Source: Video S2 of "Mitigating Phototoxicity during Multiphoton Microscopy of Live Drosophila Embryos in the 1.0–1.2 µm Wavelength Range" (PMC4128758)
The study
The authors illuminate living, unstained Drosophila embryos with femtosecond near-infrared laser pulses and test how imaging rate, wavelength and pulse duration affect development, using embryo survival and the speed of cellularization as readouts.

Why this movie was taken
To follow one embryo over a long period at a low imaging rate (about 2%). It is a wild-type embryo with no fluorescent label, glued to a coverslip; filming starts at stage 5 (about 3 h after fertilization). Single panel, one 2D plane. Third-harmonic generation (THG, red to yellow-white look-up) gives a structural image, with lipid droplets as one source of contrast; second-harmonic generation (SHG, green) is used to show muscle. Excitation 1180 nm, 3.3 s exposure every 150 s. The printed clock runs from 0 h to 37 h (the caption says 36 h). The file has 414 frames, fewer than that interval would give, so the spacing between movie frames is uncertain. Scale bar 50 µm.

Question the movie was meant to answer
What happens to the embryo, in form and in THG and SHG signal, during repeated laser imaging over about a day and a half?

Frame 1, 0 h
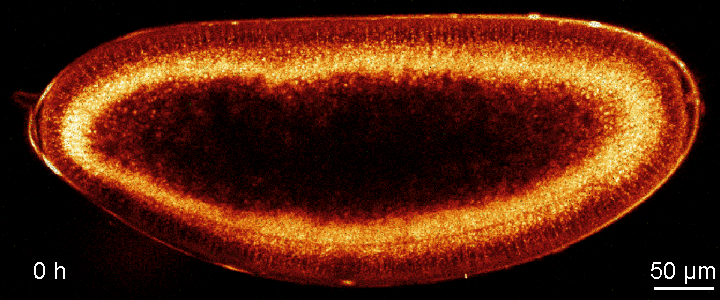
The system is a living *Drosophila* embryo about 3 h after fertilization, sealed in its vitelline envelope and fuelled by maternal yolk and lipid. After thirteen rapid nuclear divisions without cytokinesis, some 6,000 nuclei normally line the cortex of one shared cytoplasm, and plasma membrane then grows inward between them to build the first epithelium. Gastrulation, organ formation, muscle differentiation and hatching should follow within about a day. The experiment asks whether that programme survives repeated femtosecond pulses, using THG, which arises at optical interfaces such as lipid droplet surfaces, and SHG, which should appear once ordered myosin filaments assemble in muscle.

The embryo is now a blastoderm at stage 5. Its periphery is a smooth, continuous layer with fine radial striations, consistent with elongating nuclei and the membranes ingressing between them, though one frame cannot show how far these have advanced. Beneath it, a dense granular THG band marks cytoplasm packed with lipid droplets and probably yolk granules; in other work, motors carry droplets inward at this stage, clearing the cortex. The central yolk gives little THG, perhaps partly through signal loss at depth. No gastrulation fold has formed, and no muscle-like SHG is present, as expected before muscle exists.

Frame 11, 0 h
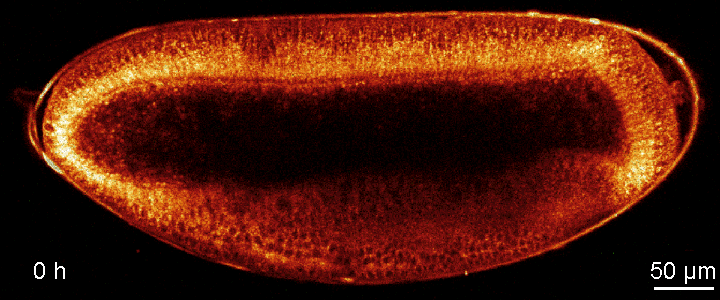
The embryo has finished cellularizing and begun gastrulation within the first clock hour, so these early pulses have not blocked its programme. A thin dark line crosses the lipid-rich band first ventrally (the convex side) and later dorsally, probably marking the boundary between the cells' new bases and the yolk. Membranes are known to advance fastest ventrally.

The ventral tissue then deepens to roughly twice its thickness, pushes into the yolk, loses its bright basal THG band and fills with dark, rounded profiles, probably nuclei. This fits ventral furrow formation, in which apical myosin constricts prospective mesoderm cells and they fold inward. This plane runs along the furrow, so the folding itself is not seen directly.

Later, the posterior epithelium flattens and draws away from the vitelline envelope, with a small clump, probably pole cells, outside it; this looks like the posterior midgut plate beginning to shift dorsally. A faint dorsal notch about a third of the way from the anterior end may be the cephalic furrow starting. No muscle-like SHG has appeared.

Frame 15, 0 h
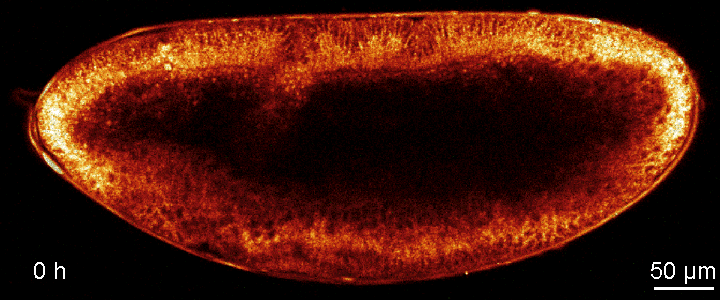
The embryo has entered the fast phase of germband extension. The posterior plate swings dorsally: the clump of probable pole cells leaves the pole, the gap beneath the vitelline envelope shifts ventrally and then closes, and lipid-rich, strongly THG-positive tissue wraps the pole. Dark rounded profiles line its inner face, probably nuclei of mesoderm beneath ectoderm. In other work, ectodermal cells intercalate through polarized myosin II, lengthening the germband, while posterior midgut invagination helps pull it around the pole. Single-cell rearrangements cannot be followed here, and pole cells do not reappear dorsally, perhaps because they lie outside this plane.

The dorsal notch deepens, and THG-bright material below it pushes into the yolk, supporting cephalic furrow formation. A fainter dark wedge farther back may be a dorsal transverse fold. Ventrally, a brighter THG band now separates a darker outer layer from deeper cells, consistent with ectoderm over internalized mesoderm. These coordinated movements suggest that repeated imaging has not stalled morphogenesis.

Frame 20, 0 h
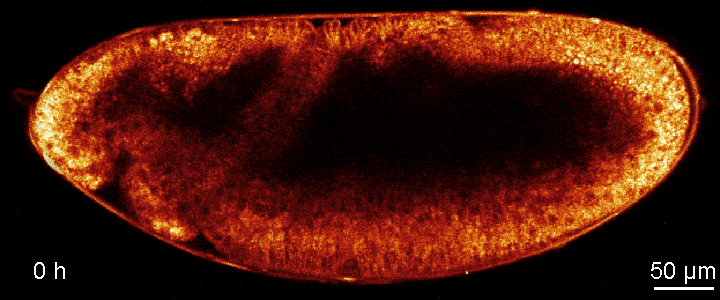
The embryo is still extending its germband, and the head is now folding as well. Dorsally, the cephalic furrow becomes a long oblique fold reaching deep into the yolk. A second inward bulge behind it supports the transverse fold suggested earlier. Between and behind these folds, dorsal cells crowd together, and some develop rounded outer ends with gaps beneath the vitelline envelope. This fits compression by the advancing germband, whose THG-bright tissue thickens along the posterior dorsal side, although its leading edge is not distinct. A gap also reopens at the posterior pole as tissue draws away.

Ventrally, two clefts open in the head. The rear one, roughly opposite the dorsal furrow, is probably the cephalic furrow's ventral end. The front one becomes a deep, curved pocket, probably the anterior midgut invagination; the stomodeum normally forms later. Along the trunk, the boundary between ectoderm and mesoderm blurs, perhaps as mesoderm spreads and divides, but divisions are not resolved. Morphogenesis continues on both sides of the furrow under imaging.

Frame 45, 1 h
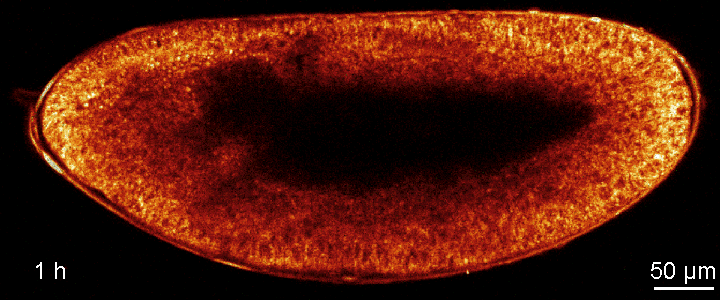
The embryo is probably completing rapid germband extension while its transient head folds unfold. The front ventral pocket narrows to an isolated dark lumen inside the head, then disappears, supporting invagination of the anterior gut. The rear cleft persists longer before closing. Dorsally, the oblique cephalic furrow fades, leaving a short dark cleft; in normal embryos this furrow is temporary, and its cells return to the surface. Rolling of the embryo could also carry these folds out of this plane.

The bulge behind the furrow gives way to a thick, radially striated THG layer reaching from the posterior pole almost to the remaining cleft. This fits germband wrapped over the dorsal side, with columnar ectoderm over mesoderm; a faint boundary within it supports two layers. As tissue fills the head and dorsal side, the yolk retreats to a narrower core. The anterior end then draws back from the vitelline envelope, perhaps as head tissue is rearranged. No muscle-like SHG has appeared.

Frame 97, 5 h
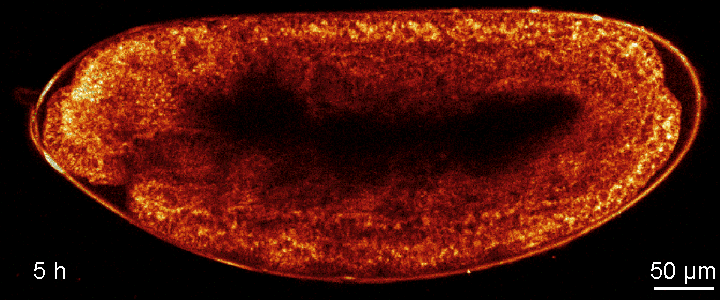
The embryo is probably passing from full germband extension into organ formation, and the clearest event is its mouth opening. Ventral head tissue first pulls away from the vitelline envelope. It then indents beneath a rounded anterior lobe, probably the clypeolabrum, and the pocket deepens into an oblique cleft with a blunt rear lip. This fits stomodeum invagination, in which ectoderm folds inward to make the foregut. By 5 h a darker tract with faint linear borders runs from the cleft toward the yolk, probably the foregut, although no open lumen is resolved.

Along the trunk, radial striation gives way to coarse THG-bright clusters over darker inner layers. Ectoderm, delaminated neuroblasts and mesoderm could account for this, but cell identities are not visible. The yolk core narrows as surrounding tissue thickens, and the residual dorsal head cleft fades.

Late on, the posterior end draws back and gains a notch, perhaps a segmental groove or early germband retraction; thick tissue still lines the dorsal side. Development continues under imaging, without muscle-like SHG.

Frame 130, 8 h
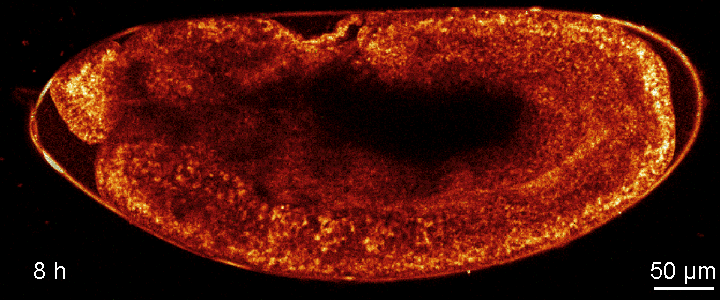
The embryo is probably retracting its germband, so the tail end that lay behind the head is now withdrawing toward the posterior. Dorsal germband tissue slides backward from soon after 5 h, at first by only 10-20 µm per hour, and accelerates to roughly 120 µm per hour by 8 h. A cleft opens at the head-germband boundary, and from about 7 h its rounded rear edge moves back roughly 60-70 µm, exposing a thin, buckled layer above the yolk that is probably amnioserosa. In other work, retraction combines germband cell-shape changes with amnioserosa pulling, but neither force is visible here. The yolk shortens and gathers beneath this gap as tissue fills the posterior. The earlier posterior notch smooths out, so it was more likely a segmental groove than the start of retraction.

In the head, the clypeolabrum sharpens into a wedge and lifts dorsally, while the lower lip advances and the mouth widens. A dark space behind the lobe could be a lumen or cell-poor tissue. Bright ventral clusters may mark the developing nerve cord; rounded bodies nearer the head could be dying cells or macrophages. No muscle-like SHG appears.

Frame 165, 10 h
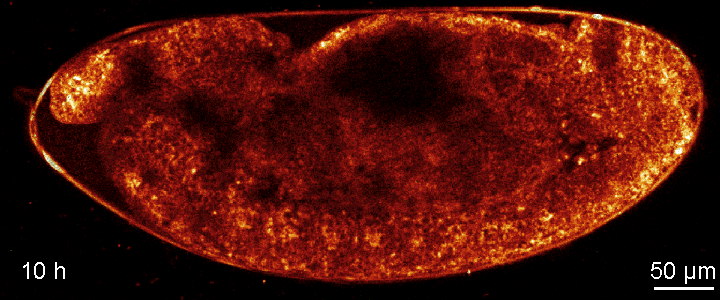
The embryo has probably finished germband retraction, bringing the tail near its final posterior position. Its leading edge moves back fastest before about 9 h, then settles after a total shift of roughly 180 µm. Rounded THG-bright bodies briefly appear in the cleft ahead of it, perhaps shed cells or macrophages. As tissue fills the posterior gap, the earlier buckled dorsal layer becomes a smooth sheet covering the yolk from head to tail, strengthening its identification as amnioserosa, which keeps the yolk enclosed until dorsal closure.

The yolk gathers into a rounder dorsal mass while tissue fills the region below, perhaps midgut primordia extending beneath it. A rounded profile and later dark spaces near the tail could be hindgut or Malpighian tubules. Regular ventral THG clusters suggest segmental nerve-cord units.

Late on, the clypeolabrum rounds and draws back, and the lower lip recedes, perhaps early head rearrangement. Retraction seems later than expected at 25 °C; cooler conditions or illumination could explain this. No muscle-like SHG appears.

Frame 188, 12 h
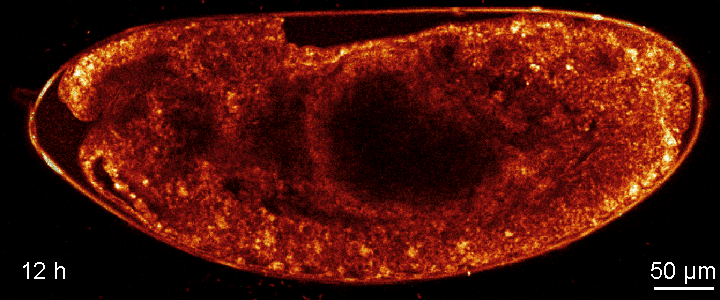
The embryo is probably enclosing its yolk in the developing midgut while starting dorsal closure and head involution. The THG-poor yolk first extends ventrally as a column, then leaves the dorsal surface and rounds into a central mass bordered by brighter tissue in front and below. This fits midgut primordia joining around the yolk, although this plane cannot show whether the tube is complete. A dark cleft beneath probably separates gut from nerve cord.

Dorsally, the presumed amnioserosa sinks from the vitelline envelope, and THG-bright tissue thickens above the yolk, perhaps as epidermis advances over it. In other work, amnioserosa contraction and an epidermal actomyosin cable drive closure. The head's rear edge changes late from a rounded lobe to a steep step, perhaps an early dorsal ridge.

The lower lip advances toward the narrowing clypeolabrum. A slit opens within it, closed outside by a thin, continuous cell layer and lined inside by bright rounded bodies, so it is probably body cavity beneath the epidermis holding hemocytes. The tail epidermis also separates from the envelope. No muscle-like SHG is evident.

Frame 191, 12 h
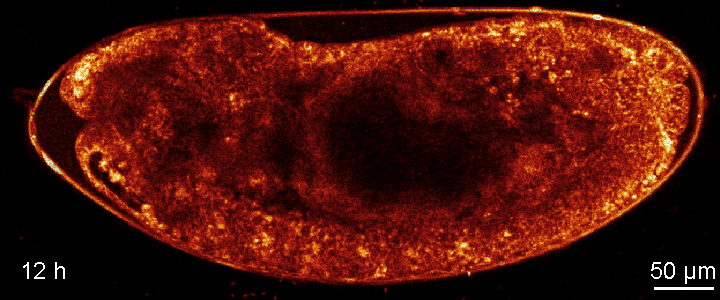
The embryo is reshaping its head while rounded, strongly THG-positive cells move through a space beneath the ventral head epidermis. The slit stays bounded outside by a thin, continuous cell layer, and the bodies along its inner wall become sparse, then reappear as clusters at new positions. This suggests motile hemocytes, many probably loaded with engulfed dying cells; in other work, hemocytes on the ventral side lie between epidermis and nerve cord (PMC2830251) and leave the head along that space. Cells shed into the cavity or passing through the plane could look similar.

The lower lip bulges slightly forward, narrowing the mouth opening. Dorsally, the steep rear edge of the head relaxes into a slope, so it was not yet a stable dorsal ridge. The presumed amnioserosa and enclosed yolk change little. No muscle-like SHG appears.

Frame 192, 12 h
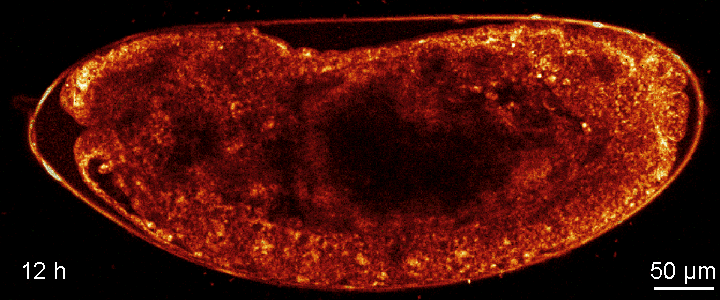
The embryo changes modestly, mostly in its internal spaces. In the tail, a thin oblique cleft now runs back from the dark spaces behind the yolk, with a few strongly THG-positive bodies along it and one near its end. It could be a hindgut or Malpighian tubule lumen, or body cavity between gut and body wall. If it is body cavity, the bodies are probably hemocytes; in other work, these cells also enter the tail and spread forward to meet those from the head.

Beneath the ventral head epidermis, most of the bright bodies have gone, leaving one rounded body near the front of a still-open slit. This supports cells moving through the space, although they may simply have left this plane.

The rear of the head slopes into the presumed amnioserosa with a slightly fuller contour, and the dorsal gap remains open, so closure and head involution show little progress here. The enclosed yolk and ventral clusters persist, without clear muscle-like SHG.

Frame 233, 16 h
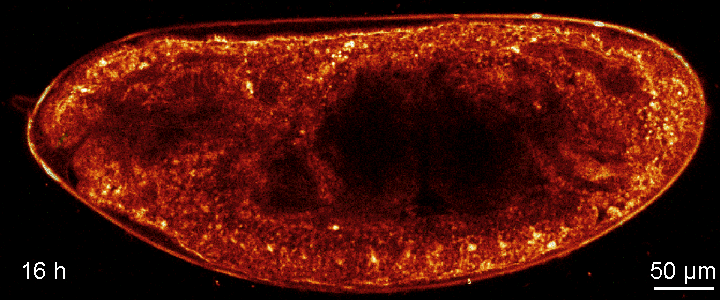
The embryo is probably finishing dorsal closure as its yolk-filled midgut begins to constrict. The dorsal dip shallows steadily and the step behind the head disappears by about 15 h, leaving a thin, nearly straight THG-bright layer. This fits epidermis meeting over the amnioserosa, although one plane cannot show the seam. Bright bodies clustered beneath it could be hemocytes or dying amnioserosa cells.

The yolk indents dorsally, then splits into two lobes around brighter tissue near 15 h; by 16 h only a faint division and a ventral notch remain. Visceral muscle normally drives such constrictions. A smaller dark chamber in front, behind a curved wall, may be anterior midgut or a caecum, while layered posterior tissue suggests hindgut.

The nerve cord gains a long THG-poor band between brighter layers from about 15 h, first anteriorly, probably neuropil forming among neuronal cell bodies.

The ventral head slit narrows and closes by about 15 h as the bright bodies leave this plane. Head and tail then fill their gaps. A darker, streaked tract behind the mouth suggests the forming pharynx; a few SHG specks near it are no commoner than background, so ordered muscle is not yet shown.

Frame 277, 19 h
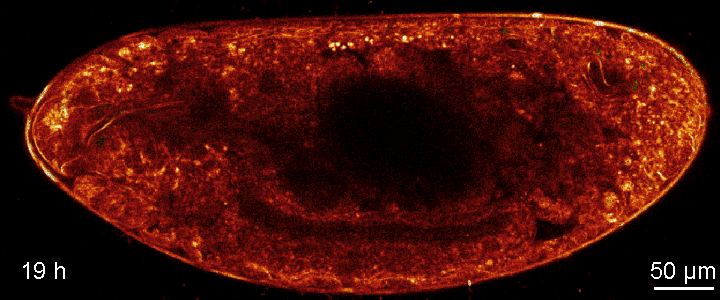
The embryo is probably starting to move while it differentiates its foregut lining. Until about 17 h its organs drift smoothly; from then on, the inside of the body jumps between some frames and often returns a few frames later, within a vitelline envelope that stays still. This fits small turns driven by early muscle activity; in other work, the first twitches come at stage 16 and are myogenic (PMC3631234). Single contractions are not resolved.

A thin THG line appears in the streaked tract behind the mouth by about 17 h, reaches almost to the midgut near 18.5 h, then slips out of plane as paired lines sharpen near the mouth. This fits pharynx and oesophagus lined by new cuticle, although a narrow lumen could look similar. A curved line in the tail may be cuticle of hindgut or trachea.

Ventrally, the neuropil-like band alternates with rows of bright segmental clusters as the body turns. The nerve cord's rounded rear end and a widening cavity behind it support shortening. The midgut's yolk lobes give way to one rounded profile, perhaps as chambers shift out of plane. Scattered SHG specks increase slightly, without clear muscle fibres.

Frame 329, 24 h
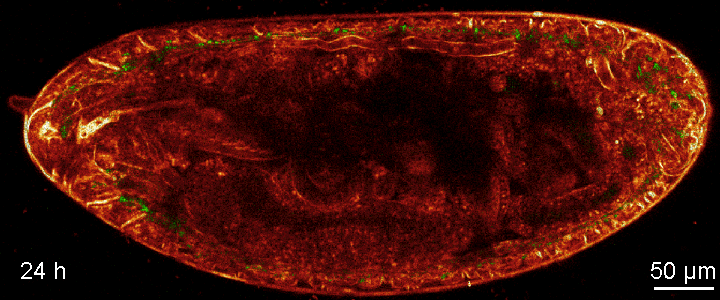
The embryo is now building larval muscle, cuticle and airways. SHG grows from scattered specks into patches in the dorsal head and tail by 22 h. By 24 h it forms a nearly continuous band beneath the dorsal epidermis, with more along the ventral head and posterior body wall, so ordered myosin filaments are probably accumulating in body-wall muscle.

The epidermal surface becomes scalloped from about 20-21 h, first most clearly at the rear and later along the back, consistent with cuticle secretion and folding. Paired THG lines appear in the posterior dorsal region by 20 h and extend along much of the back by 24 h, fitting tracheal trunks. The tail's curved line resolves into a ring, then a tube, making trachea near a posterior spiracle likelier than the hindgut I also considered. A thick THG-bright wedge behind the mouth probably marks mouthpart cuticle.

The round yolk profile gives way to looped, gut-like profiles just after 23 h. The midgut is probably coiling, but the change is abrupt, so a turn of the body contributes. Organs keep jumping out of plane and back, as expected of continuing muscle-driven movement; frames lie twice as far apart after 23 h, so later jumps are not directly comparable.

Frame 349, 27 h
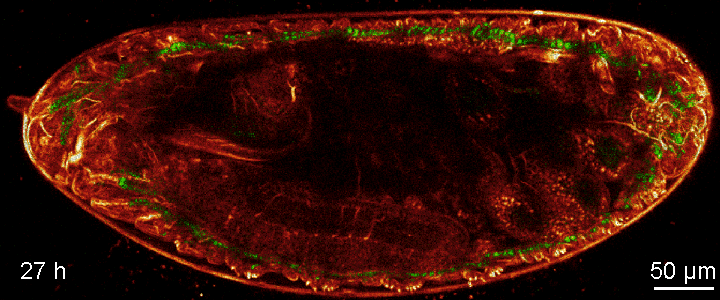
The embryo has probably filled its airways with gas, becoming a nearly mature larva. At the start of this interval, within one sampling step of about 9 min, the paired dorsal lines become intensely THG-bright, supporting tracheal trunks, since a gas-tissue interface should give much stronger THG than fluid. Fine branches also brighten near the posterior gut and around the ventral nerve cord by 25 h, suggesting that filling reaches smaller tubes. In other work, epithelial cells clear the liquid before gas replaces it, and filling needs body-wall muscle (PMC4736026); neither step is seen here.

Body-wall SHG strengthens into a beaded, almost continuous band, consistent with sarcomeres in developing muscle. Around 26 h, the head, gut and tail shift together, bringing a tracheal tube at the rear into view; many structures partly return by 27 h, continuing the intermittent turns seen earlier. Ventral tooth-like projections sharpen, probably denticle belts. Posterior rounded profiles rimmed by bright granules may be midgut loops with lipid-rich cells. The animal remains unhatched, later than expected at 25 °C.

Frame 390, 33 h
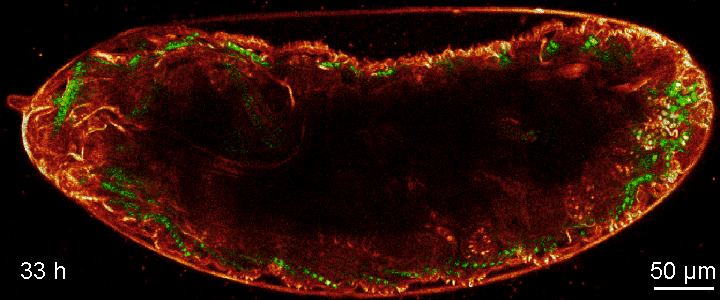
The animal is now probably a mobile larva, repeatedly contracting its body wall inside the unopened envelope. Near 28 h the ventral wall draws in, most clearly behind the head. The back dips near 29 h, then more deeply near 31, 32 and 33 h, reaching roughly 40 µm from the envelope. The 31 h and 32 h dips each relax within two or three frames. Changing sites and repeated recovery fit muscle contraction against internal fluid pressure better than steady shrinkage or collapse.

The mouthparts, foregut lining and nerve cord blur or leave this plane at 29 h, return by about 30 h, then largely leave again by 33 h. Near 31.5 h the denticle belts briefly vanish while bright mouthparts appear on the dorsal side of the head, so the larva probably rolls partly and back. Body-wall SHG stays beaded, consistent with intact sarcomeres, and fainter patches above the foregut may be pharyngeal or gut muscle. Individual contractions are too fast for this sampling.

The larva has not hatched; cool conditions or illumination could explain the delay, but its muscles evidently still work.

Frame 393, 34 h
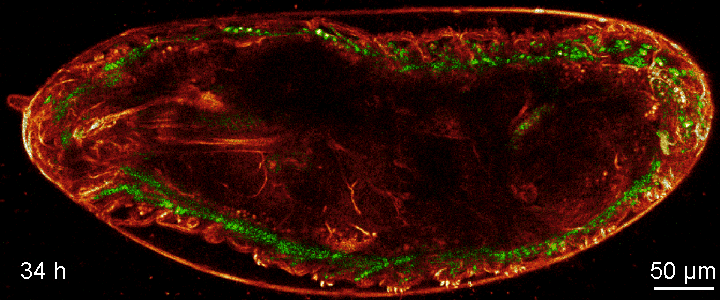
The larva is still alive and moving inside its envelope. The deep dorsal dip reverses almost completely within the next frame, as earlier dips did, just as the head pulls back from the anterior envelope. The head then presses forward again, the back dips nearer the tail, and by 34 h the rear dorsal and front ventral body wall are both drawn in. Such shifting sites suggest segmental muscles working against internal fluid, although sampling is too sparse to show whether waves travel.

Ventral body-wall SHG changes from thin beaded rows to a broad, nearly continuous band, probably because rolling or bending brings more longitudinal muscle into the plane, not because new muscle forms. The mouthparts and lined pharynx return with it, with faint SHG just above that may be pharyngeal dilator muscle. THG-bright branches near the nerve cord and gut, probably gas-filled tracheae, also change with the plane. The larva remains unhatched.

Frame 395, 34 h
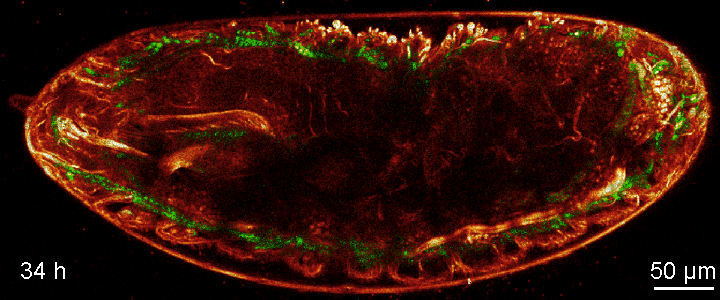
The larva has probably rolled about its long axis inside the envelope, perhaps by close to half a turn. It first relaxes: the drawn-in back refills the envelope, and body-wall SHG resolves into segment-length blocks on both sides, with faint cross-bands ventrally. This fits longitudinal muscles attached at segment borders, with sarcomeres in register.

Then the anatomy largely reverses. Clusters of strongly THG-positive teeth, probably ventral denticle belts, line the side where the back had been, while the original ventral side loses most of its teeth. A thick THG-bright tube, probably a gas-filled dorsal tracheal trunk, now runs along that opposite rear wall. SHG lies beneath the bright pharyngeal line rather than above it, as expected if dorsal pharyngeal dilators turned with the head.

The inward dip between the tooth clusters is therefore probably ventral body wall contracting. Asymmetric muscle contractions could drive the roll, though the turn itself is not resolved. The larva remains mobile but unhatched.

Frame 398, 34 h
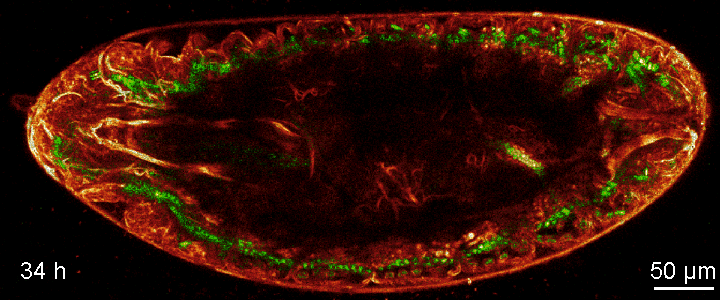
The larva has probably rolled again, by roughly a quarter turn, leaving it cut closer to a left-right plane. The denticle clusters leave the plane within one frame and the body wall that was drawn in between them relaxes outward, while the thick tracheal trunk persists one frame longer before leaving too. Two diverging, THG-bright arms now lie in the head, probably paired plates of the cuticular mouth skeleton, and two tubes converge on the tail tip, fitting tracheae entering the posterior spiracles. Beaded SHG lines both flanks, as expected of lateral body-wall muscle.

One flank behind the head then buckles into a steep step and deep cuticular folds, with its SHG band bent around them, consistent with muscles shortening this region and pulling the head back. A short SHG-bright rod, glimpsed on and off since about 26 h, returns deep in the posterior, perhaps hindgut muscle. Fine tracheal branches shift, as organs move with the animal. The larva stays active but unhatched.

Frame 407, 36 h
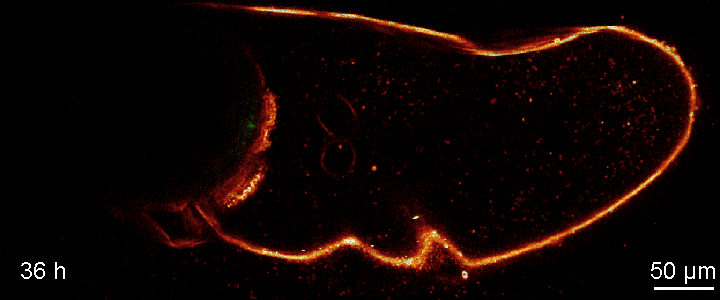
The larva has probably just hatched, completing embryogenesis despite repeated imaging. Beforehand it rolls back toward its original orientation: probable denticle belts and the nerve-cord region return ventrally by 35 h, followed by a dorsal gas-filled trachea. Body wall and mouthparts keep changing shape and position, while beaded SHG indicates intact sarcomeres.

Then, in one sampling step, the larva vacates most of the vitelline envelope. The envelope gapes anteriorly and buckles inward, probably having lost the support of the body and its internal fluid. In other work, larvae tear it with their mouth hooks and push out by peristalsis; neither is resolved here. At the open end, a curved body surface with bead-like THG points, perhaps denticles, backed by faint SHG, is probably larval body wall still crossing the plane. Specks and thin curved films remain inside, perhaps fluid residue and shed membrane.

Hatching is late for 25 °C, but development and muscle function were sufficient for escape.

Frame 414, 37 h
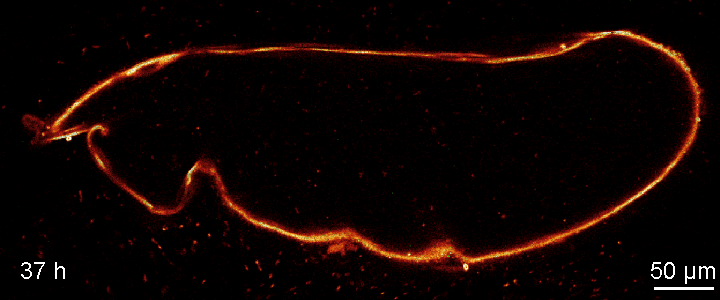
The larva has now left completely, confirming the hatching I called probable and so completing embryogenesis under repeated imaging. Its body wall still lies at the open end one frame after the previous view, fainter and without clear SHG, and by the next frame it is gone. SHG leaves with the animal, as expected if muscle was its source, while the empty vitelline envelope keeps strong THG at its interfaces.

The envelope springs back as the larva departs: its anterior walls come together, the two ventral buckles flatten, and a new deep fold forms nearer the front. This suggests an elastic shell released from the larva's push. A free, curled edge beside the anterior tip probably marks the tear. The loose films vanish, perhaps carried out with fluid.

The envelope then stays still while specks around it change position, probably debris or microbes drifting in the medium. The movie shows successful, if late, hatching, but not whether the larva survived afterwards.

